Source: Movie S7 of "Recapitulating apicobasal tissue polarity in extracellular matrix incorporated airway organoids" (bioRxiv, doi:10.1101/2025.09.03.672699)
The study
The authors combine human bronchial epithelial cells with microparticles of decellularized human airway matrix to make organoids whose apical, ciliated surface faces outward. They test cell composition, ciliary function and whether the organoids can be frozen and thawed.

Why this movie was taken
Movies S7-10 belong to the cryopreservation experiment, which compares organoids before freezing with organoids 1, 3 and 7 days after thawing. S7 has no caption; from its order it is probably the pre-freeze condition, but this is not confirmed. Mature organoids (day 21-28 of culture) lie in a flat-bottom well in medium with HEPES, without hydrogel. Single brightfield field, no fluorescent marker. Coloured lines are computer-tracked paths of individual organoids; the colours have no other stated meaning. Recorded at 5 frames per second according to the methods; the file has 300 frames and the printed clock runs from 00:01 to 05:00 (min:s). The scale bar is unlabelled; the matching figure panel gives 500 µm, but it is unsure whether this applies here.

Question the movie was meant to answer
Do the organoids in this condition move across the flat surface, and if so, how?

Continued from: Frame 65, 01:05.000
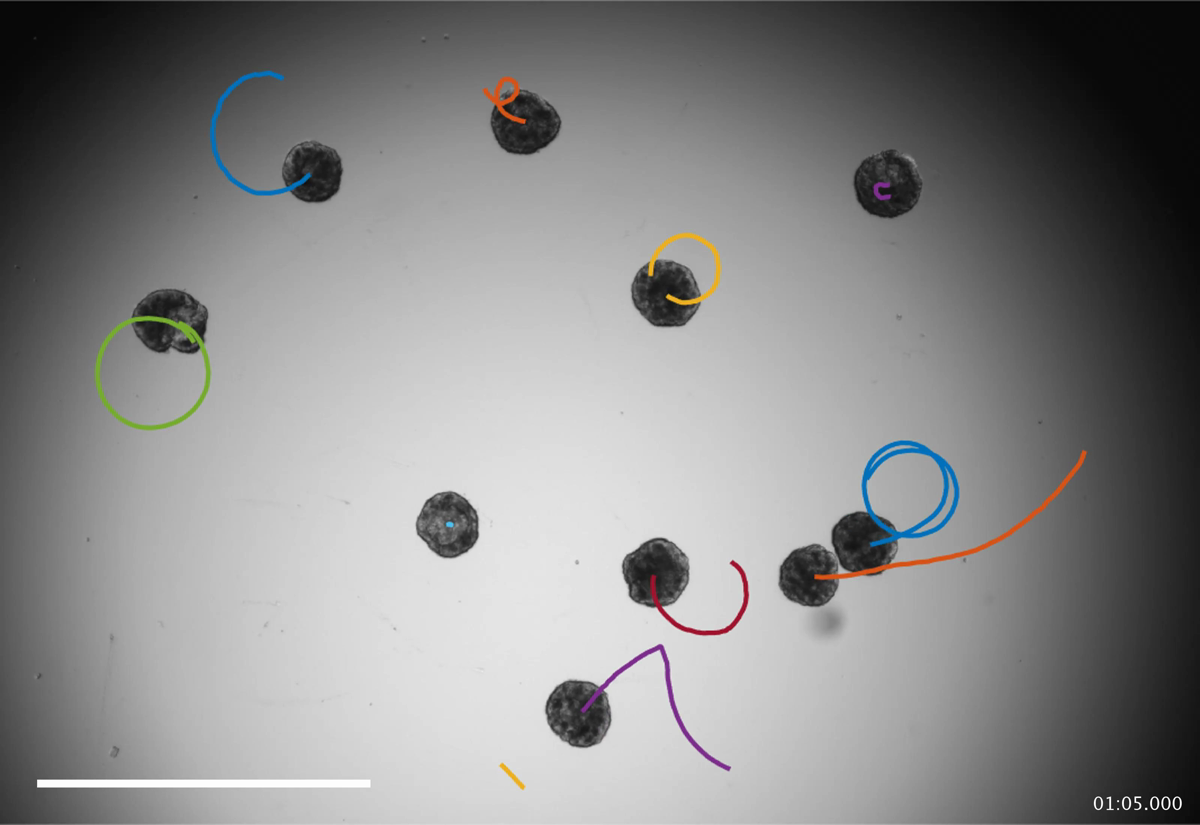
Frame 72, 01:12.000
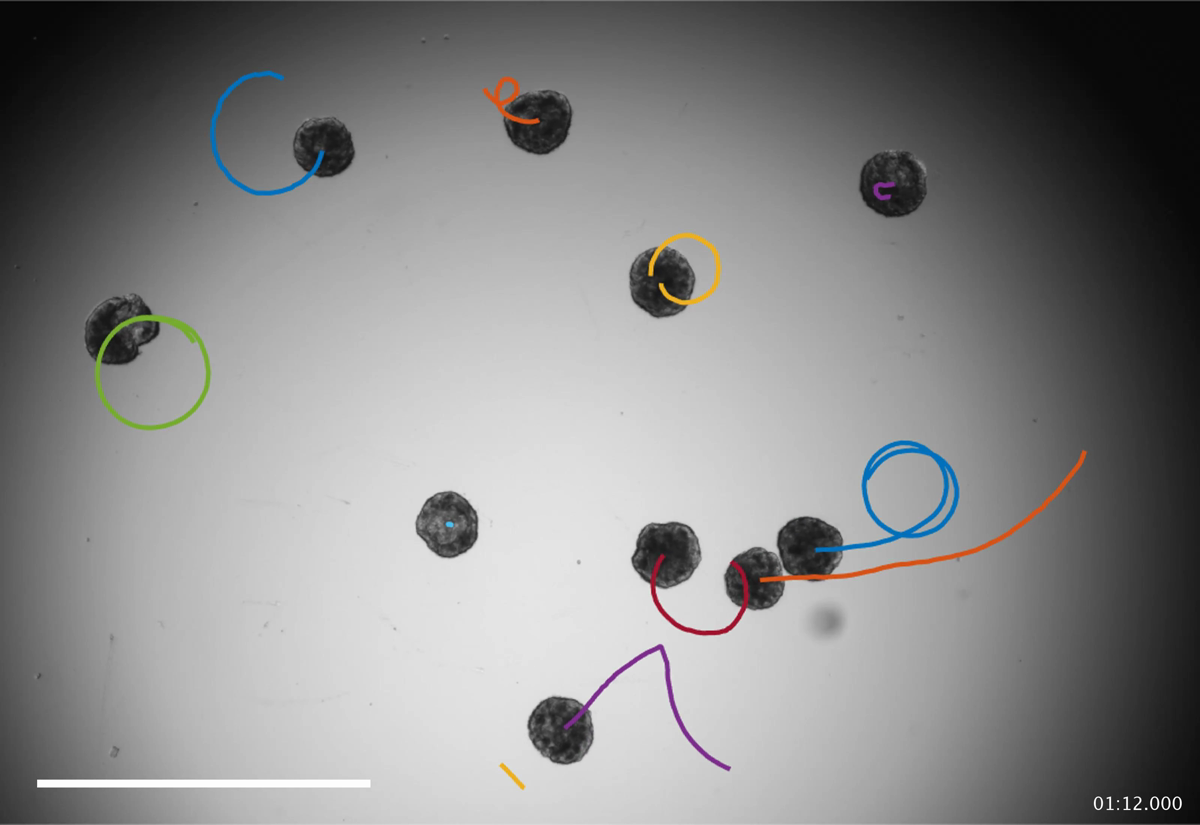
The fastest organoid and its neighbour now travel as a stable pair. Their spacing stays near one body diameter, their shared axis has almost stopped turning, and they run nearly straight at close to the fast organoid's solo speed. That axis lies oblique to their heading, so a simple push between centres would drive the neighbour off course. Its own thrust probably offsets this sideways push, while the neighbour's resistance counters the fast organoid's clockwise turn. Mucus or shear through a thin film could also couple them.

A third encounter is developing: the dented organoid keeps curving clockwise, back toward the pair. About half a body diameter of clear medium remains, and it has not visibly been deflected.

The notched organoid starts retracing its first circle closely, its notch still turning counterclockwise, confirming that thrust and torque repeat when nothing interferes. The slow organoid creeps out of its hook, so it is not fixed in place; the paler one remains still.

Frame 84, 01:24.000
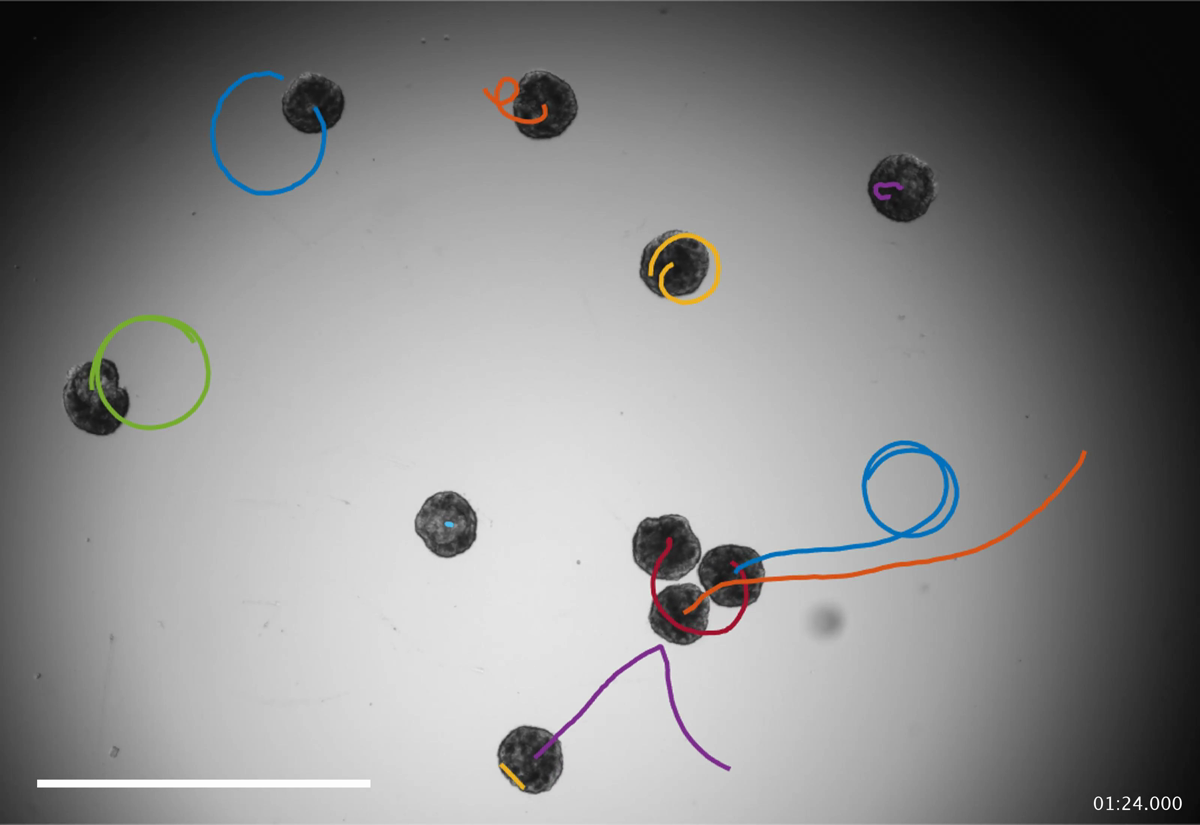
The travelling pair has run into the dented organoid, and all three now form a tight triangle. The leading neighbour meets the dented organoid's lower flank, turns counterclockwise and slides around beneath it. The fast organoid follows it in and loses only about a fifth of its speed by the end. It also bends counterclockwise, against its own torque, probably because the dented organoid blocks the clockwise route while the neighbour gives way. The dented organoid stops advancing midway and then slips back slightly, so its thrust is roughly balanced by the push from the others. Contact, thin-film drag or sticky mucus could all contribute, and adhesion remains unproven.

Organoids away from the cluster keep moving, so the dented organoid's stop is local and not a general loss of ciliary beating. The notched one continues its second counterclockwise lap, slightly outside the first. The central clockwise circler is now spiralling inside its first loop, so its thrust-to-torque ratio has probably fallen. The uppermost organoid hooks counterclockwise again, so its torque has regained influence.

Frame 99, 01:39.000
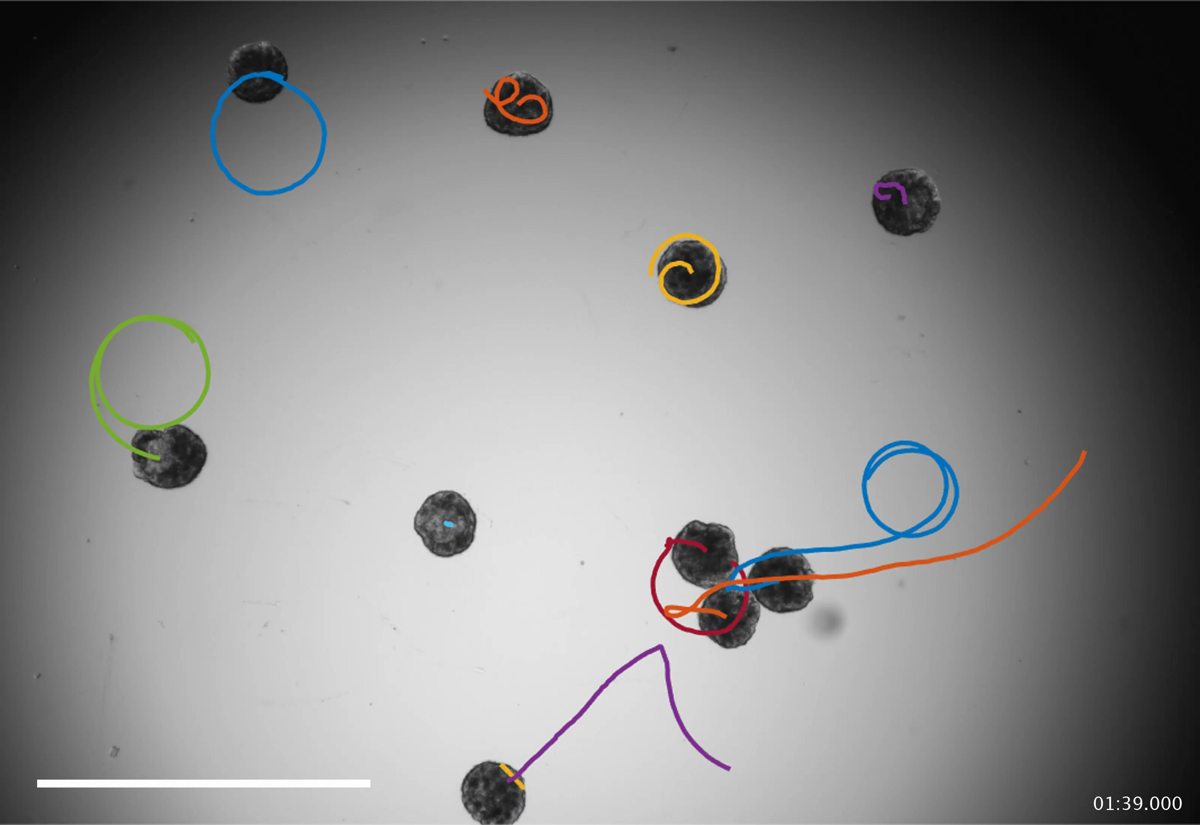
The three-organoid cluster has broken its stalemate and reversed, so the forces that had nearly cancelled now sum to a net push. The pair halts within a second or two and hesitates for several more. Meanwhile the fast organoid rolls: its surface pattern is replaced within seconds and a ragged stretch of edge comes into view, so different cilia probably face the plastic. Then the dented organoid resumes its clockwise turn toward the other two, and all three head back the way the pair came. The fast organoid has made a counterclockwise U-turn, against its own bias, so the roll, or its neighbours carrying it, probably reset its thrust. The dented one cannot be the only motor: it moves slowest, and a gap opens between it and the fast organoid. The pair stays edge to edge.

The central circler slows as its spiral tightens but keeps turning, so it is losing thrust more than torque. The uppermost organoid hooks counterclockwise while its outline changes from round to flattened. This suggests rolling, which would bring different cilia to face the plastic and could explain its changing course. The notched organoid's second lap is clearly wider than its first, its notch still turning with it.

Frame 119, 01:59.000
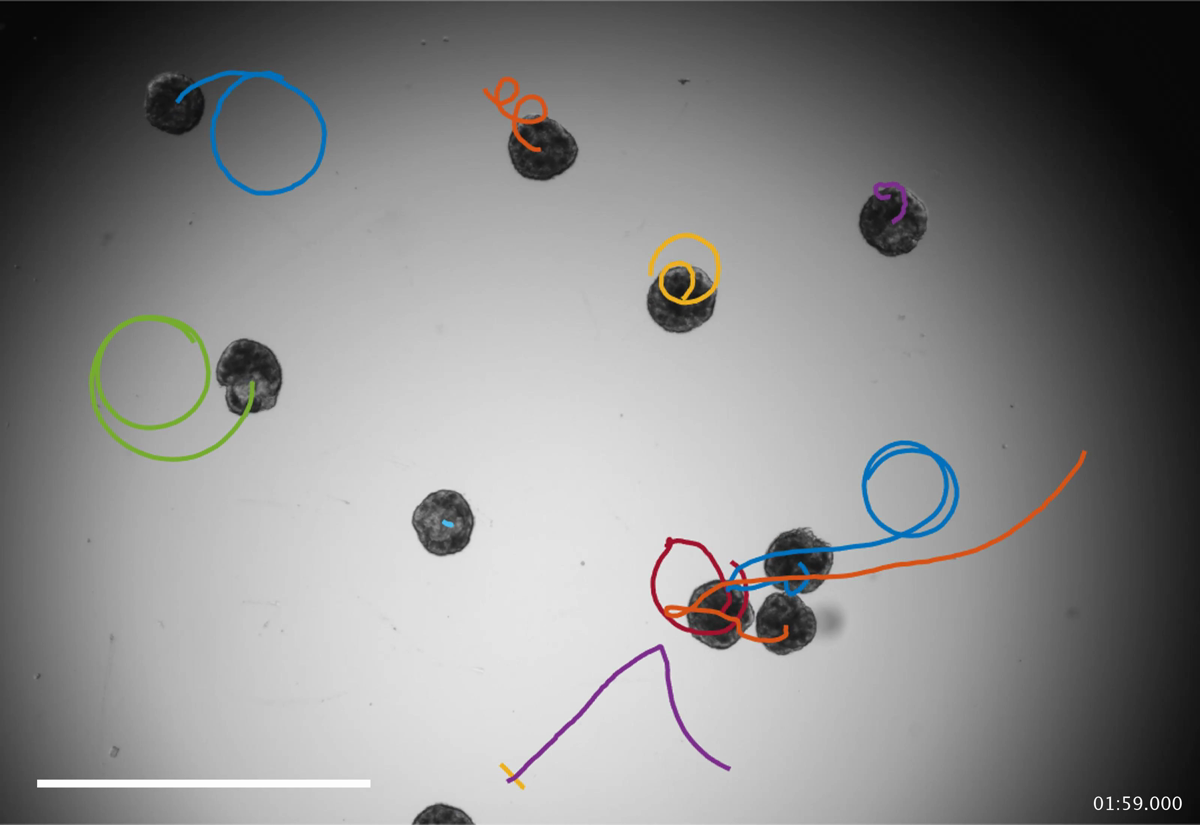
The three-organoid cluster has become a slow rotor: its members keep their triangle and swing together by roughly 50 degrees counterclockwise, while the cluster shifts only about half a body diameter. The dented organoid follows its usual clockwise arc down one flank. The neighbour slides beneath and then upward, and the fast organoid finally moves upward, well below its solo speed. Offset thrusts probably largely cancel as translation but leave a torque on the group.

The bodies show which contact grips. The fast organoid and its neighbour each turn about 60 degrees counterclockwise, close to the turn of the line joining them, so they move nearly as one piece. The dented organoid also stays edge to edge with the neighbour, but its body turns about 50 degrees clockwise, its own sense, so that contact slips. Adhesion remains unproven.

The notched organoid's arc widens further, its notch still turning with it, then it slows abruptly in the last seconds. The upper-left counterclockwise circler leaves its first loop on a broader curve. The central circler still spirals slowly inward at an unchanged spin. The uppermost organoid's outline changes from flattened to pointed to rounder as it runs straighter, supporting rolling.

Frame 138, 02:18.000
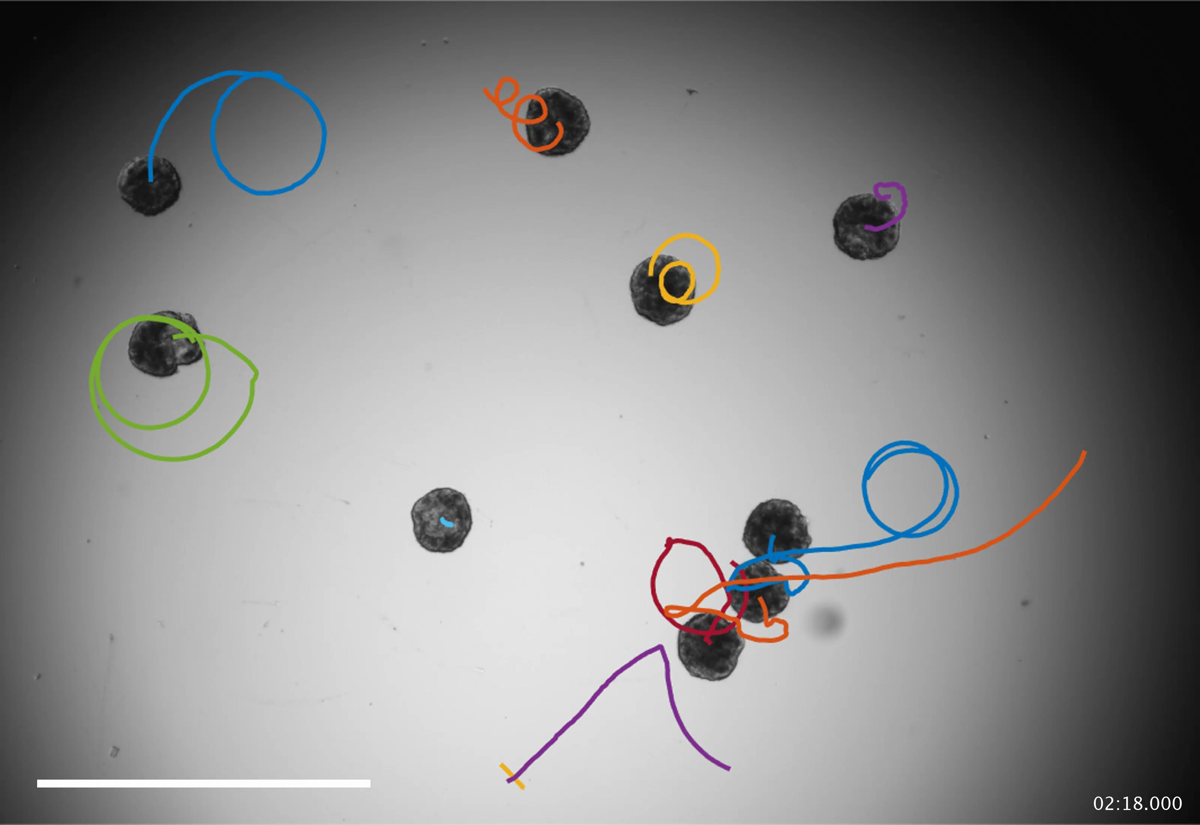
The three-organoid cluster is opening from a triangle into a chain, so its offset thrusts no longer simply spin it as a rotor. For about ten seconds the fast organoid and its neighbour creep sideways while the dented one keeps edging away on its own course and then stalls. The fast organoid and its neighbour then change surface pattern within a second or two, so both probably roll against each other, and the fast one's ragged edge turns out of view. Straight afterwards it bends clockwise, its original sense, and accelerates away from the dented one. The neighbour follows almost edge to edge and now sits between them. The roll may have put effective cilia back against the plastic, with the neighbour dragged along or swimming behind; adhesion remains unproven.

The notched organoid nearly stops while its notch swings counterclockwise, then leaves at about its earlier speed on a new heading. Its widening arc was therefore not a lasting rise in thrust-to-torque ratio; a brief roll or drag against the plastic may have made it pivot.

The central circler travels about a fifth slower than before at the same spin, so its spiral is still slowly tightening. The slow organoid creeps steadily through a clockwise bend, showing weak but persistent drive.

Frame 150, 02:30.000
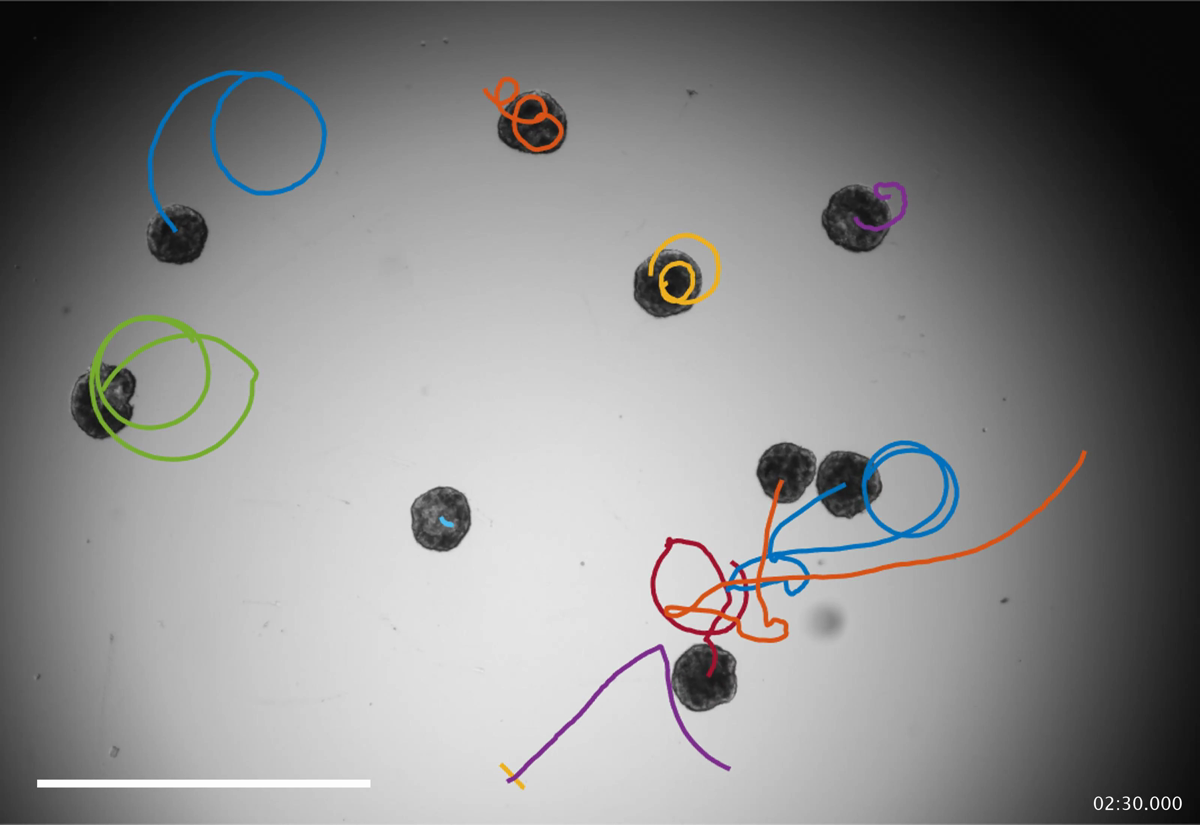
The fast organoid and its neighbour now swing round together, almost as one body. Both pull clear of the dented organoid. The fast one moves at close to its solo speed on a course that bends only slightly, and the neighbour sweeps along the outside, faster than either swims alone. Their spacing stays near one body diameter while their shared axis rotates roughly 80 degrees clockwise, and both bodies turn clockwise too, the neighbour somewhat more. Pushing from behind cannot explain this, because the neighbour started behind, and a freely slipping film should not turn it so far. The fast organoid's clockwise torque, passed on through a grip such as mucus or meshed cilia, fits best, so real coupling is more likely than before, though adhesion remains unproven.

The dented organoid, released, swims off clockwise at its original pace, so both its turning bias and its drive survived the encounter.

The notched organoid resumes a counterclockwise arc at a good pace, confirming that its stall was temporary. The central circler barely advances but its body still spins at about 5 degrees per second, so it has lost net thrust and kept its torque. The paler one has turned about 40 degrees clockwise since the start and edged a fifth of a diameter, so it is not fully fixed.

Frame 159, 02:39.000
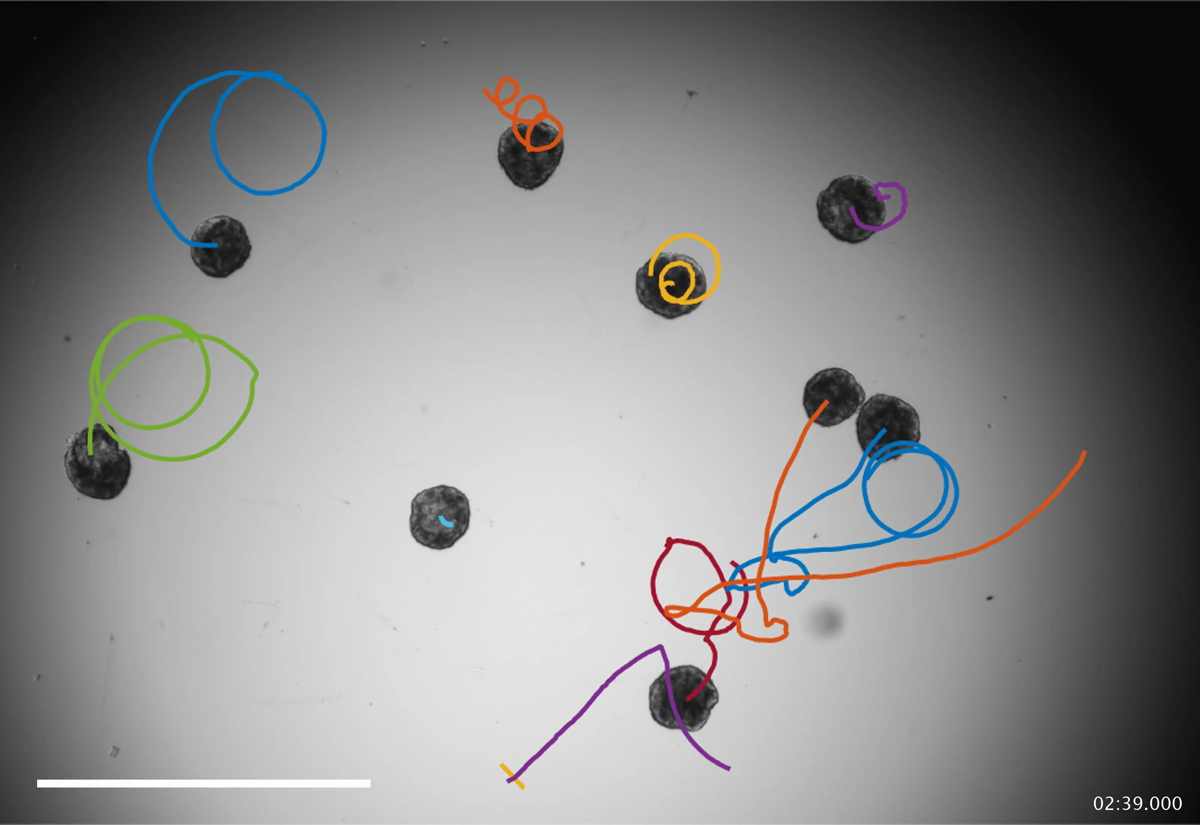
The pair is still travelling as one unit, but it is turning much less than before. The fast organoid moves at close to its solo speed and its neighbour again moves faster, edge to edge with it. Their shared axis rotates only about 20 degrees clockwise, where the fast organoid's solo turning rate would give about 90, and both bodies turn by similarly small amounts. It even veers briefly counterclockwise before bending back, so its clockwise torque does not simply steer the pair, as I suggested. The neighbour's own thrust, or drag between them, probably counters it; mucus coupling remains possible.

The uppermost organoid completes a third small counterclockwise loop, shifted onward from the others, as its outline changes from flattened to tapered. The same views of its surface return about once per body turn, so its spin axis is tilted and different cilia face the plastic in a repeating order.

The upper-left circler bends counterclockwise more tightly again, so its broader arc was temporary. The notched organoid's notch keeps turning with its path, and the dented one swims clockwise slightly faster than at the start. The central circler hardly travels but spins on at about 5 degrees per second.

